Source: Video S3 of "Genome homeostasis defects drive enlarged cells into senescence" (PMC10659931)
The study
The authors arrest cultured human cells in G1 for about 6 days with the Cdk4/6 inhibitor palbociclib. During the arrest cells either keep growing ("enlarged") or are kept near normal size by contact inhibition or the mTOR inhibitor Torin1 ("size-constrained"). The drugs are then washed out and the cells followed.

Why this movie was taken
It is one of a set comparing size-constrained and enlarged hTERT-RPE1 cells, with control or p53 siRNA. This one should be size-constrained cells transfected with p53 siRNA; the size-constraint method is not stated for it. Cells carry FUCCI reporters: magenta is mCherry-Cdt1(30-120), which marks G1 nuclei; green is mAG1-geminin(1-110), which accumulates after cell-cycle entry. Fluorescence is overlaid on brightfield. Single panel, 20x objective, images every 5 to 6 min; imaging began right after washout, and these experiments ran 48 h. No clock or scale bar is visible in the first and last frames.

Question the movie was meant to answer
How do these cells behave after release from the arrest, and does lowering p53 make a difference?

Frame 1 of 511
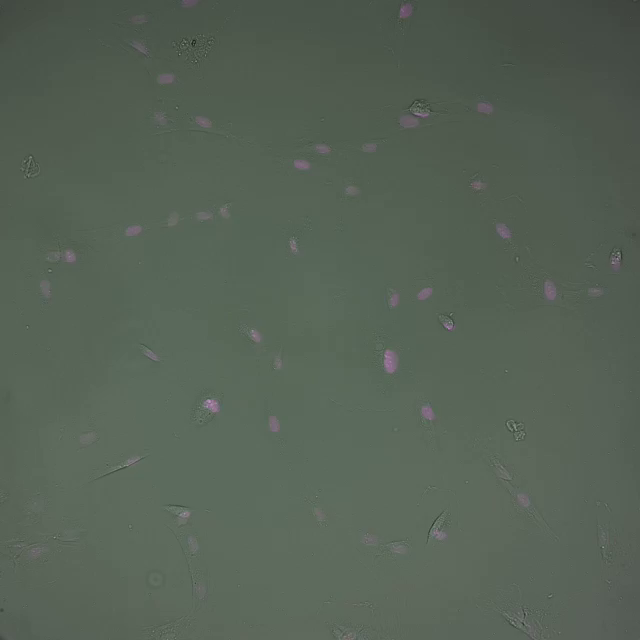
These hTERT-RPE1 cells are at the G1 gate, where palbociclib has held them for about six days by blocking Cdk4/6. Normally cyclin D-Cdk4/6 starts inactivating Rb, which frees E2F to switch on cyclin E and S-phase genes. The FUCCI pair follows that step through protein destruction: the Cdt1 fragment builds up in G1 and is degraded once S phase begins, while the geminin fragment is destroyed by APC/C-Cdh1 in G1 and accumulates only after Cdh1 is shut off.

The cells still read as arrested. Most visible nuclei carry the Cdt1 reporter, none is convincingly geminin-positive (the tinted background could hide weak signal), and I see no clear mitotic figure. Uneven Cdt1 brightness probably reflects differences in expression. The cells are sparse and spread, many elongated, with mostly modest oval nuclei that fit restrained growth, though a few are larger. A few granular, refractile bodies may be dying or poorly attached cells.

Washout should restore Cdk4/6 activity. In other work, overgrowth during arrest triggers stress and p53-p21 signalling that blocks re-entry or causes later withdrawal. The test is whether cells spared that growth cycle and divide normally, and whether p53 knockdown, which this frame cannot verify, changes much.

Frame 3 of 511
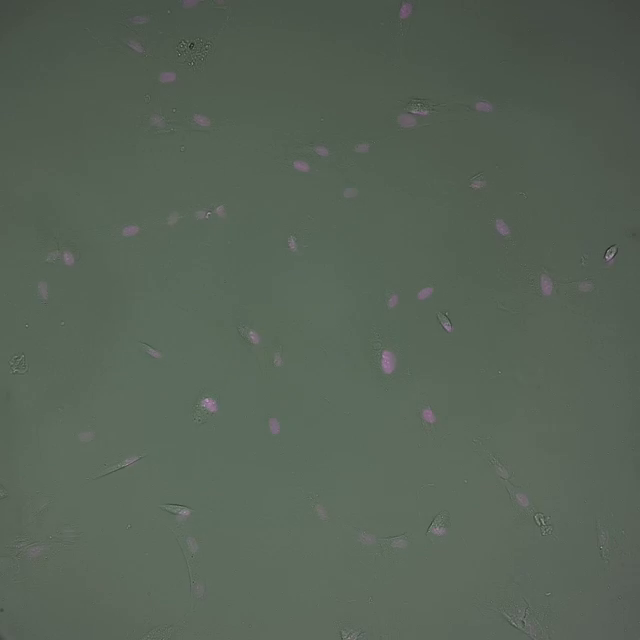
The cells remain in G1 over these 10 to 12 minutes, as expected: their nuclei keep the Cdt1 reporter, with no convincing rise in geminin and no mitosis. Even if Cdk4/6 regained activity as soon as palbociclib was removed, cells must still phosphorylate Rb, make E2F targets such as cyclin E, and build Cdk2 activity before the reporters switch. In other work on palbociclib release, that takes hours.

The cytoskeleton is already active. A compact, granular Cdt1-positive cell draws out into a spindle, a narrow one broadens around its nucleus, and another flattens beside its neighbour. This probably reflects actin and adhesion turnover, perhaps with re-spreading after the medium change, and is not evidence of cell-cycle entry.

This also refines my earlier reading of the granular bodies: two without Cdt1 signal drift freely and are probably detached dead cells or remnants, whereas the Cdt1-positive ones that reshape in place look alive.

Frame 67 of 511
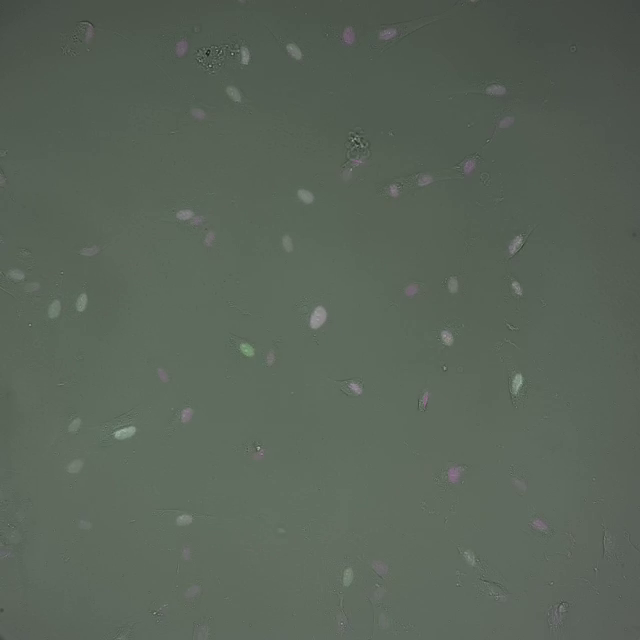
These cells are now leaving the G1 arrest, and not in step. About three hours after washout, a few Cdt1-positive nuclei begin to gain geminin. By now, roughly 5.5 to 6.5 hours in, many are pale with both reporters, while others still carry Cdt1 alone. Geminin can only accumulate once APC/C-Cdh1 is turned off, so in these cells the Cdk4/6-Rb-E2F pathway has probably restarted, with E2F-driven Emi1 and rising Cdk2 activity silencing Cdh1.

Overlap of the reporters marks the G1/S transition, because SCF-Skp2 takes time to remove the Cdt1 fragment. One small central cell has gone furthest: its nucleus passed through the mixed state and is now almost purely geminin-positive, so it is probably in S phase. The largest central nucleus turned mixed only late, so a bigger nucleus has not prevented entry.

I see no convincing mitosis yet, as expected if replication has just begun. Without the control siRNA movie, this entry cannot be credited to p53 loss.

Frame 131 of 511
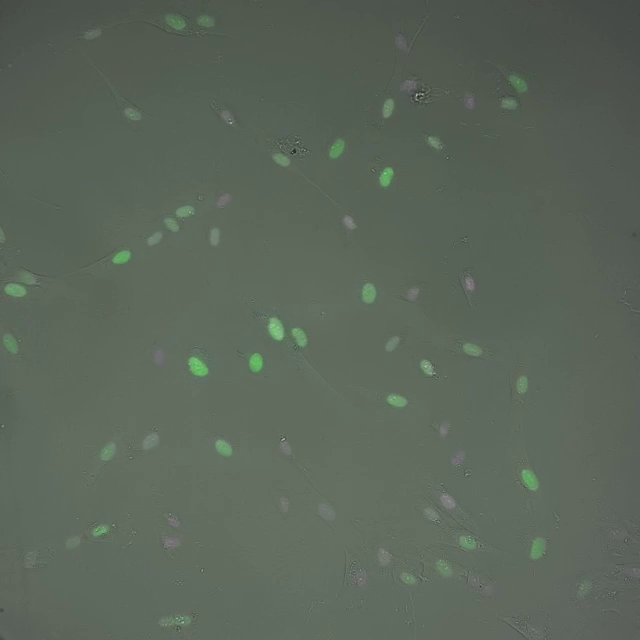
Most of these cells have now shut off APC/C-Cdh1 and committed to the cell cycle, about 11 to 13 hours after washout. Geminin-dominated nuclei, rare before, are now widespread. Entry is still staggered: some nuclei remain mixed, and a minority keep mainly Cdt1, so they are late or still blocked.

The switch is gradual within each cell. The largest central nucleus stays mixed for several hours, then becomes clearly geminin-dominated late in the interval, and the elongated mixed nucleus to its lower left makes the same change sooner. This fits steady geminin build-up while SCF-Skp2 slowly clears the Cdt1 fragment, so the overlap probably extends into S phase rather than marking a sharp G1/S boundary.

The small pioneer cell remains geminin-positive and undivided, probably still in S or G2. I see no convincing division; neighbouring nuclei have come together by migration where I can follow them. Entry is therefore common, but completing the cycle, and p53's part in it, remain untested.

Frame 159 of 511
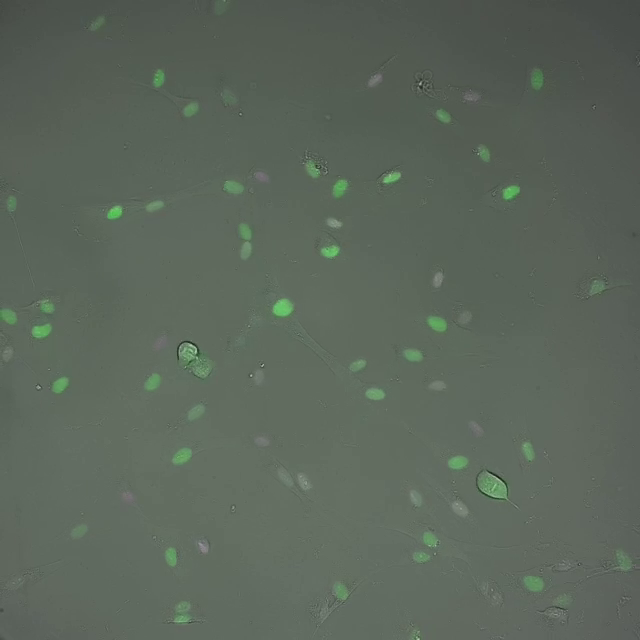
The first cells have reached mitosis and divided, about 13 to 16 hours after washout. In the small pioneer cell and its bright neighbour, geminin spills from the nucleus through the whole cell at nearly the same time, the sign that cyclin B-Cdk1 has probably triggered nuclear envelope breakdown. The pioneer rounds quickly and cleaves into two bodies 20 to 40 minutes later; its daughters then flatten and dim within about 10 to 20 minutes, consistent with APC/C destroying geminin at mitotic exit. The larger neighbour draws in its edges more slowly and splits into two touching bodies 45 to 70 minutes after breakdown. Both finish, so the spindle checkpoint was satisfied in each, and the difference is mostly time spent rounding.

A third cell, toward the lower right, has rounded with geminin throughout and a central band resembling a metaphase plate, leaving a thin retraction tail. The large central nucleus keeps geminin confined and bright, so it is still in S or G2. Some arrested cells can therefore complete S and G2; whether p53 knockdown helped remains unknown.

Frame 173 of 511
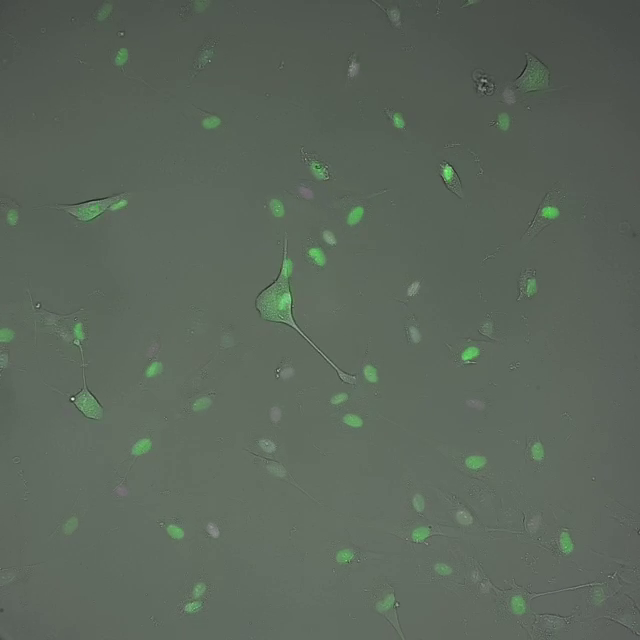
The population is moving from isolated divisions into a wave of mitosis, roughly 14 to 17 hours after washout. Four cells now hold geminin throughout the cytoplasm and are pulling in their edges, including the large central one. Its nucleus kept geminin until about 25 minutes ago; the protein then spread through the cell within one 15-minute gap, as expected when the envelope breaks down, and cortical actomyosin is probably contracting the body, leaving a long tail. The bright spot inside is probably a neighbour's overlapping nucleus. This cell first gained geminin around 9 to 10 hours ago, so its size has not kept it from mitosis.

Earlier dividers show that exit works. The cell with the plate-like band split into two within about 10 minutes, and a left-edge cell went from geminin release, through a visible metaphase-like plate, to paired bodies in about 40 to 50 minutes. Their signal then fades as daughters spread, consistent with APC/C destroying geminin. A few Cdt1-only nuclei still lag.

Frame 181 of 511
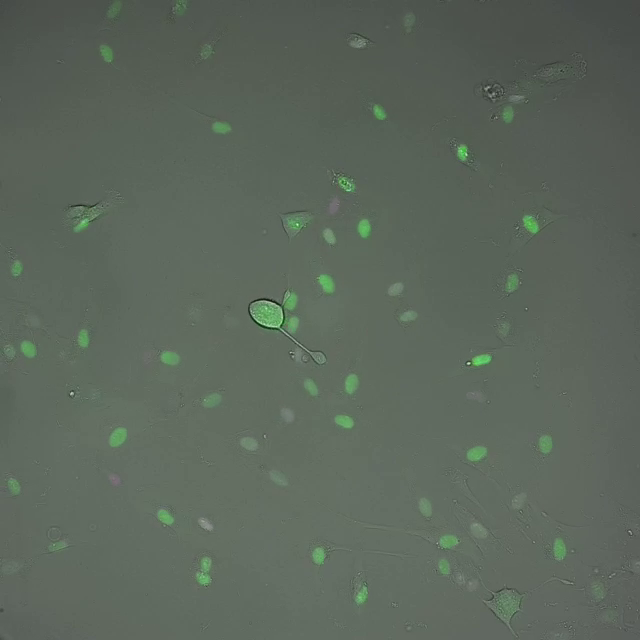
Three of the four mitotic cells have completed division over these 40 to 48 minutes, while the large central one still holds in mitosis. The lower-left cell splits first; the upper-left and upper-right cells round up and cleave soon after. Their daughters flatten and lose geminin within about 10 to 25 minutes, as expected once APC/C destroys it and cyclin B. An undivided neighbour touching the upper-left pair keeps its nuclear geminin, so destruction is confined to the dividing cell.

The central cell rounds slowly, reeling in its tail, and pulls away from two interphase nuclei, confirming that its earlier bright spot was an overlapping neighbour. It remains geminin-filled roughly 65 to 75 minutes after envelope breakdown, longer than the left-edge cell took to divide. Slow rounding or incomplete chromosome attachment, with the spindle checkpoint still restraining APC/C, could explain this.

Two more cells, just above it and at lower right, abruptly release nuclear geminin near the end, extending the wave.

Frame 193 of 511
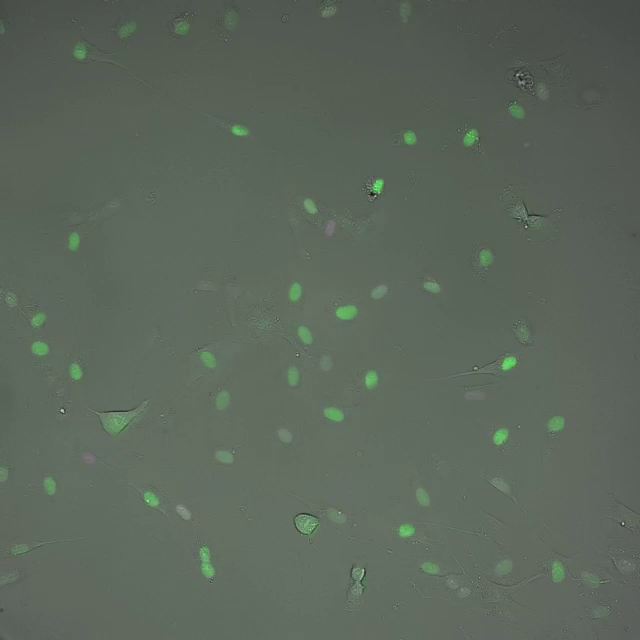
The mitotic wave is at full swing, about 16 to 19 hours after washout, with five cells dividing in this hour. In the cell right of the Cdt1-only nucleus above centre, geminin escapes the nucleus, the body rounds and two daughters appear within roughly 20 to 35 minutes. The upper-right and lower-central cells follow closely, so spindle assembly and checkpoint satisfaction look prompt. Their daughters flatten and dim within 10 to 25 minutes, consistent with renewed geminin destruction by APC/C. At the end, a left-side cell and a lower-central cell have just released geminin and are contracting.

The large central cell leaves mitosis differently: after roughly 90 to 110 minutes it flattens as a single body and loses geminin, with no cleavage furrow or daughter pair at any step. Its tail stays joined to it while both flatten, and the pale nucleus left near the tail tip belongs to a neighbour already there. It has therefore most likely slipped out of mitosis or failed cytokinesis, leaving one probably tetraploid cell, though its fading signal cannot show the nuclei. A few Cdt1-only nuclei persist, still uncommitted.

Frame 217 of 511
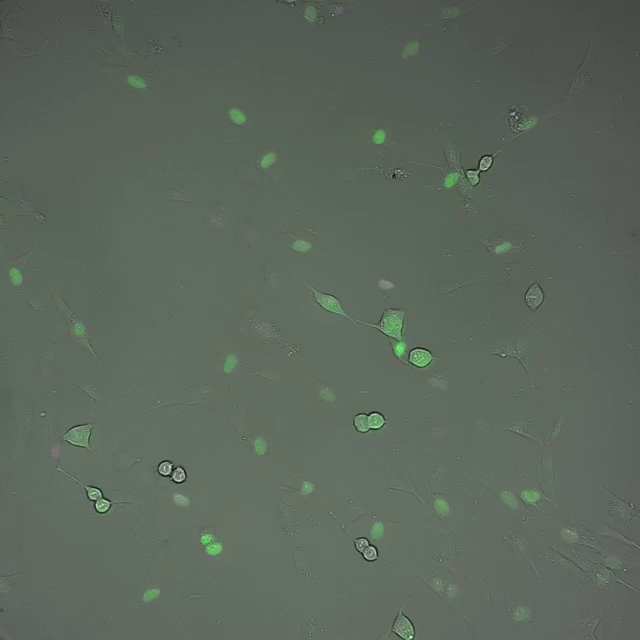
The mitotic wave peaks about 18 to 21.5 hours after washout: eleven cells are in or just leaving mitosis, five as daughter pairs and six still undivided. Division is fast and mostly clean. Of the cells that had released geminin 20 to 24 minutes ago, four in the lower half have now split into equal rounded pairs, so the spindle checkpoint is probably satisfied promptly. At upper right, two neighbours divide in succession, and the first pair is already flattening and losing geminin as the second cleaves.

In the central cluster, three cells release geminin almost together, while a nucleus touching them keeps its own. Each cell therefore still runs its own Cdk1 switch; the near-synchrony probably reflects similar entry times.

The long-lagging Cdt1-only nucleus above centre has turned pale and mixed, so it appears to be a late entrant rather than permanently withdrawn; another Cdt1-only nucleus persists at far left. A few of the earliest daughters now regain faint Cdt1, as expected in a new G1. The large central cell that left mitosis without dividing stays one flat, granular body. What these cells do next, and p53's role, remain open.

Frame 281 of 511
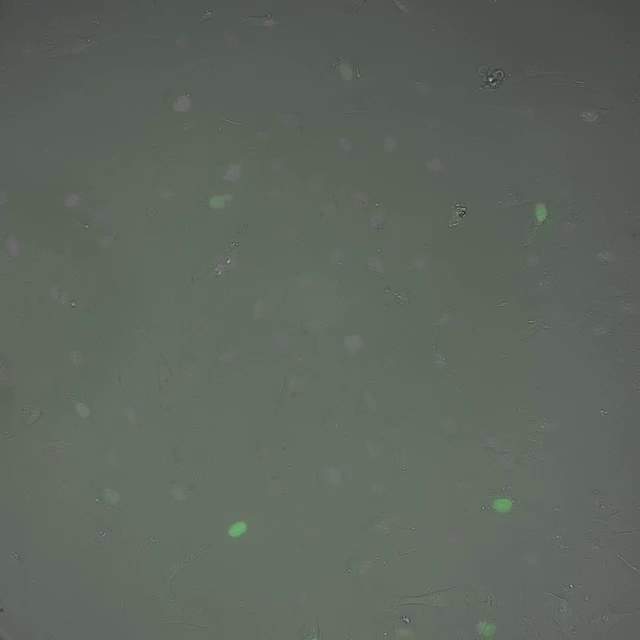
The first division wave is ending, about 23 to 28 hours after washout, and most cells have passed into a new G1. Only about five clearly geminin-bright nuclei remain. Many flat cells carry faint Cdt1, as expected when APC/C-Cdh1 destroys geminin in daughters while Cdt1 rebuilds; it is weaker than in the arrested cells, probably after hours rather than days of accumulation.

Stragglers continue. The late entrant above centre becomes geminin-positive as it migrates up and to the right, and the far-left Cdt1-only nucleus also turns mixed, so both delays were reversible. At lower left, two touching geminin-bright nuclei release geminin into one cell, probably binucleate or with a lobed nucleus. It rounds, shows a metaphase-like plate and cleaves only about 2 to 2.5 hours after release; the two bodies then flatten into one sheet, so whether cytokinesis held is unclear.

One daughter of the first dividers has already gained geminin, its nucleus becoming two-lobed: the first sign of a second S phase. The large cell that left mitosis undivided instead regains Cdt1 alone, as one granular cell with a two-lobed signal.

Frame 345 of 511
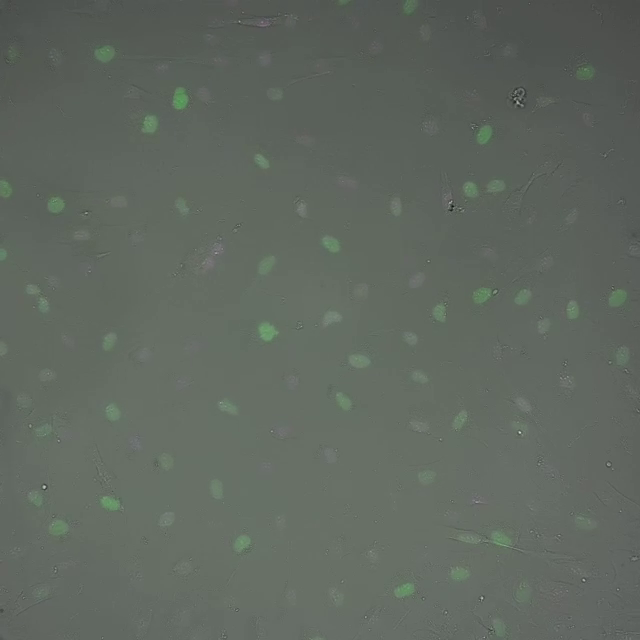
Daughter cells are entering a second cycle in numbers, about 28.5 to 34.5 hours after washout. At the start only about five nuclei were clearly geminin-bright; now dozens carry geminin, far too many to be first-cycle stragglers. The rise becomes obvious over roughly the last three to four hours, some 8 to 12 hours after the division peak. The quiet period was therefore mostly an ordinary G1, not withdrawal. Daughters have probably rebuilt Cdk4/6 and Cdk2 activity and silenced APC/C-Cdh1, although geminin alone cannot show that replication is normal.

Stragglers finish too: two lower cells enter mitosis early, and the late entrant, now at upper right, cleaves 20 to 40 minutes after releasing geminin.

A large central nucleus that held Cdt1 in the preceding G1 gains geminin and buds a small bleb. The two-lobed nucleus was single and oval for hours after its parent divided, so failed cytokinesis need not explain its shape.

The granular cell that left mitosis undivided still carries only Cdt1, now brightening in two lobes. In other work, delayed mitosis triggers a p53-dependent G1 arrest [PMC11821534]; if that holds it here, p53 knockdown was incomplete, but a p53-independent block is equally possible.

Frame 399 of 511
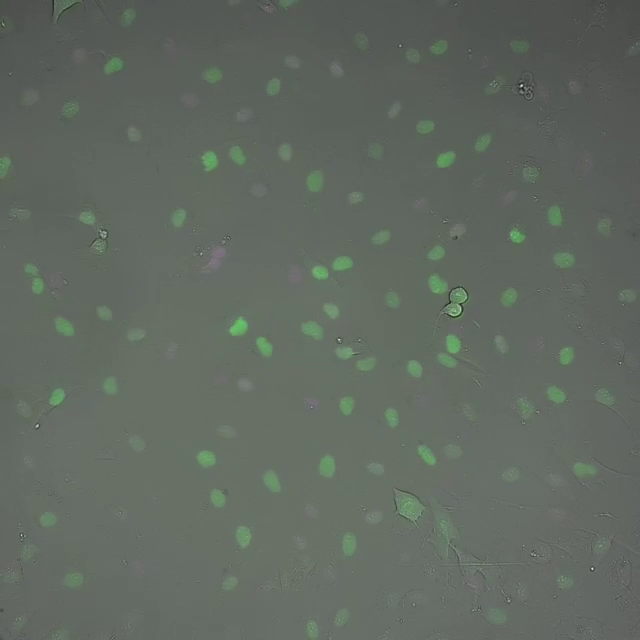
The second cycle is now reaching mitosis, about 33 to 40 hours after washout. Geminin has strengthened in nuclei that were pale or mixed, so most cells appear to be in S or G2, and divisions rise from isolated pairs to several cells at once. A left-side cell and one right of centre go from nuclear geminin to paired bodies in under an hour, so their spindle checkpoints probably clear normally. Three more, two lower and one at the top edge, now hold geminin throughout, consistent with envelope breakdown. Some early dividers were already bright and could be first-cycle stragglers, but timing and the rising numbers favour second divisions.

The two-lobed cell is a traceable case: it releases geminin, contracts and splits into two adjoining bodies within about 50 minutes, early in the interval and roughly 17 to 21 hours after its parent divided. Its shape did not block it. The large central nucleus becomes smoother but stays geminin-bright and undivided. The granular cell that left mitosis undivided still carries only Cdt1, probably a genuine withdrawal. Repeated cycling fits size constraint preserving proliferation, but p53's contribution still needs the control.

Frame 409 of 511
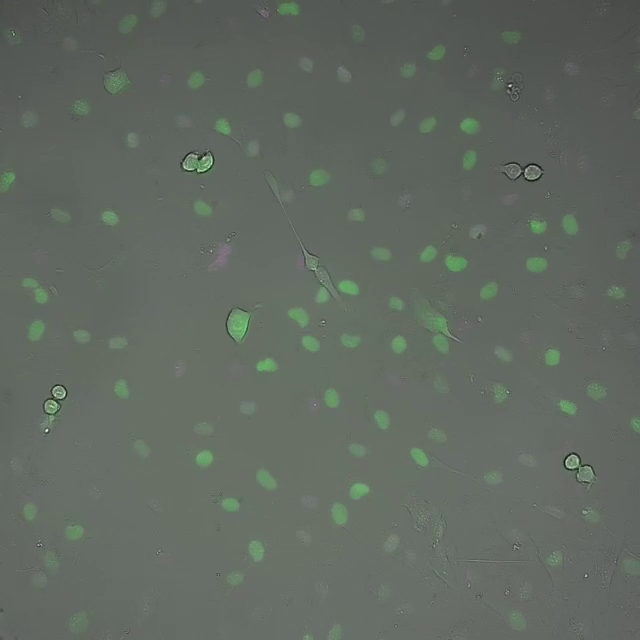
The second mitotic wave is building, about 34 to 41 hours after washout: seven cells cleave within this 50 to 60 minutes. The two lower geminin-filled cells divide about 10 to 12 minutes apart, and their daughters then flatten and lose signal, as expected when APC/C destroys geminin. The left-side cell goes from geminin release to paired bodies in about 25 to 30 minutes, and the upper-left one reaches furrowing in 35 to 42, so the spindle checkpoint still clears promptly in most cells.

One central cell cleaves while keeping a long retraction tail, and cytoplasm spreads back along it afterwards. Incomplete edge retraction therefore did not prevent division.

Three more cells have recently released geminin. One is the large central cell whose nucleus was irregular hours ago: geminin left that nucleus 15 to 30 minutes ago and the body is contracting, so its irregular shape did not block mitotic entry. Geminin probably peaks in late G2 as nuclei deform before mitosis, so irregular shape alone need not mean damage or failed cytokinesis. The granular Cdt1-only cell remains withdrawn.

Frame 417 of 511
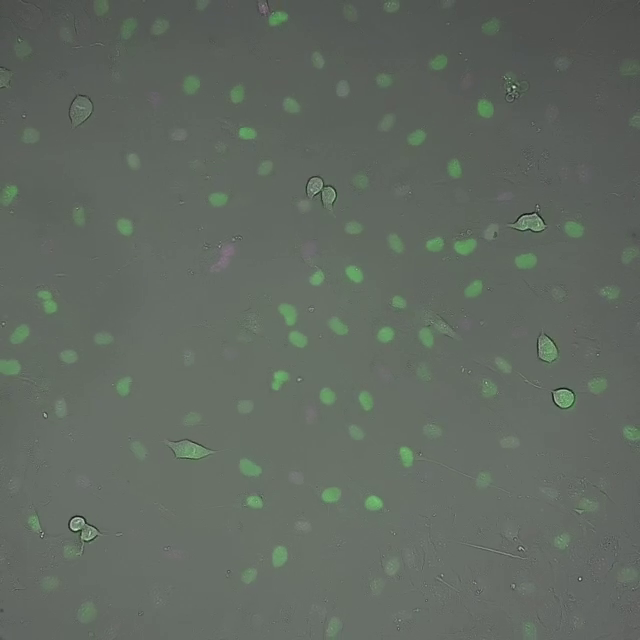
The second mitotic wave reaches full swing about 34.5 to 41.5 hours after washout. All three cells that had recently released geminin divide within 15 to 30 minutes, including the large central one, which splits into two bodies 30 to 55 minutes after release. Daughters then flatten and dim, as expected once APC/C destroys geminin.

Six more cells release nuclear geminin in the first 15 to 18 minutes. They lie far apart, so the clustering probably reflects similar cycle timing, or chance, rather than a signal between cells. From there their pace differs. The upper-central and lower-left ones contract and cleave within 20 to 30 minutes. The other four remain undivided: one at right is indented, perhaps starting to furrow, one is fully round, and the lower-left spindle-shaped one is still pulling in its edges. That lag is too short to suggest checkpoint arrest. A late upper-left cell also contracts.

Another central nucleus deepens its lobes while keeping geminin. Its envelope is therefore probably intact, though late-G2 deformation, abnormal structure and overlapping nuclei remain possible. The granular cell still carries only Cdt1.

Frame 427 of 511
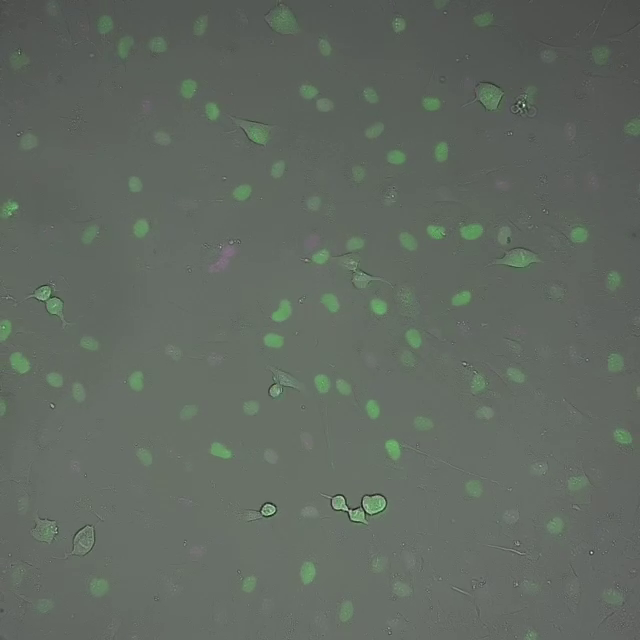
The second mitotic wave continues at full strength, about 35 to 42.5 hours after washout. The four lagging cells and the late upper-left one all cleave within 10 to 18 minutes, so their delay was ordinary variation, with no sign of lasting checkpoint arrest.

Two lobed nuclei now show what their shape meant. The central one and the twin-lobed one at left each release geminin throughout a single cell, contract, and form two bodies 25 to 40 minutes later. Late-G2 deformation now looks more likely than overlapping nuclei, though two-way cleavage cannot exclude tetraploidy or chromosome missegregation. The central pair spreads unevenly: one daughter is flat while the other is still round.

At lower centre, two adjacent cells enter mitosis nearly together; one has divided while the other is indented, probably starting to furrow. At least four more, in the upper half and at right, have released geminin and are contracting, so the supply of G2 cells is not yet exhausted. The granular cell keeps only Cdt1.

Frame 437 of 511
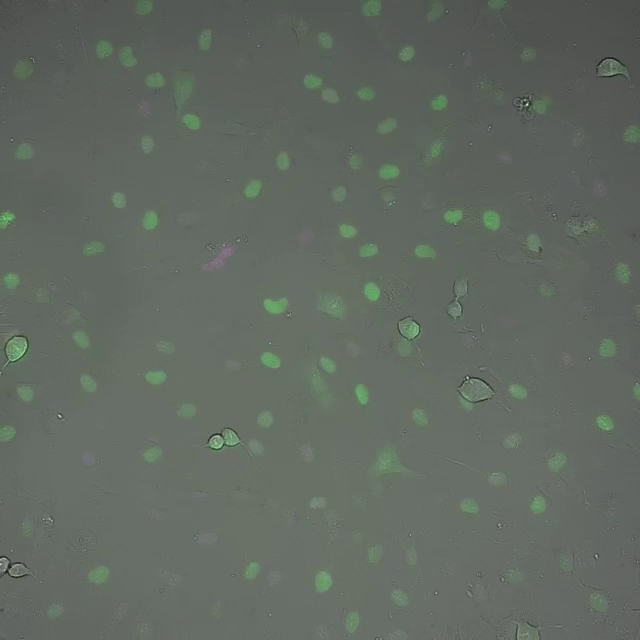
The second mitotic wave is stronger still about 36 to 43.5 hours after washout, with about a dozen cells cleaving in this 50 to 60 minutes. All four cells that were contracting in the upper half and at right split within 10 to 30 minutes, as do two at lower left and the indented lower-central cell.

New entrants are just as quick. A right-side cell releases geminin, rounds and divides in about 30 minutes, and its daughters are already flattening. Five other cells lose nuclear confinement at nearly the same time, consistent with Cdk1-driven envelope breakdown. Two become pairs within about 25 to 40 minutes, while the left-edge cell and two right of centre remain single, still too early to infer a checkpoint delay.

At least four more have just released geminin, so G2 cells still feed the wave. A deeply notched central nucleus keeps its geminin, so its envelope is probably intact. The granular cell remains Cdt1-only. Repeated division is clear; p53's contribution is not.

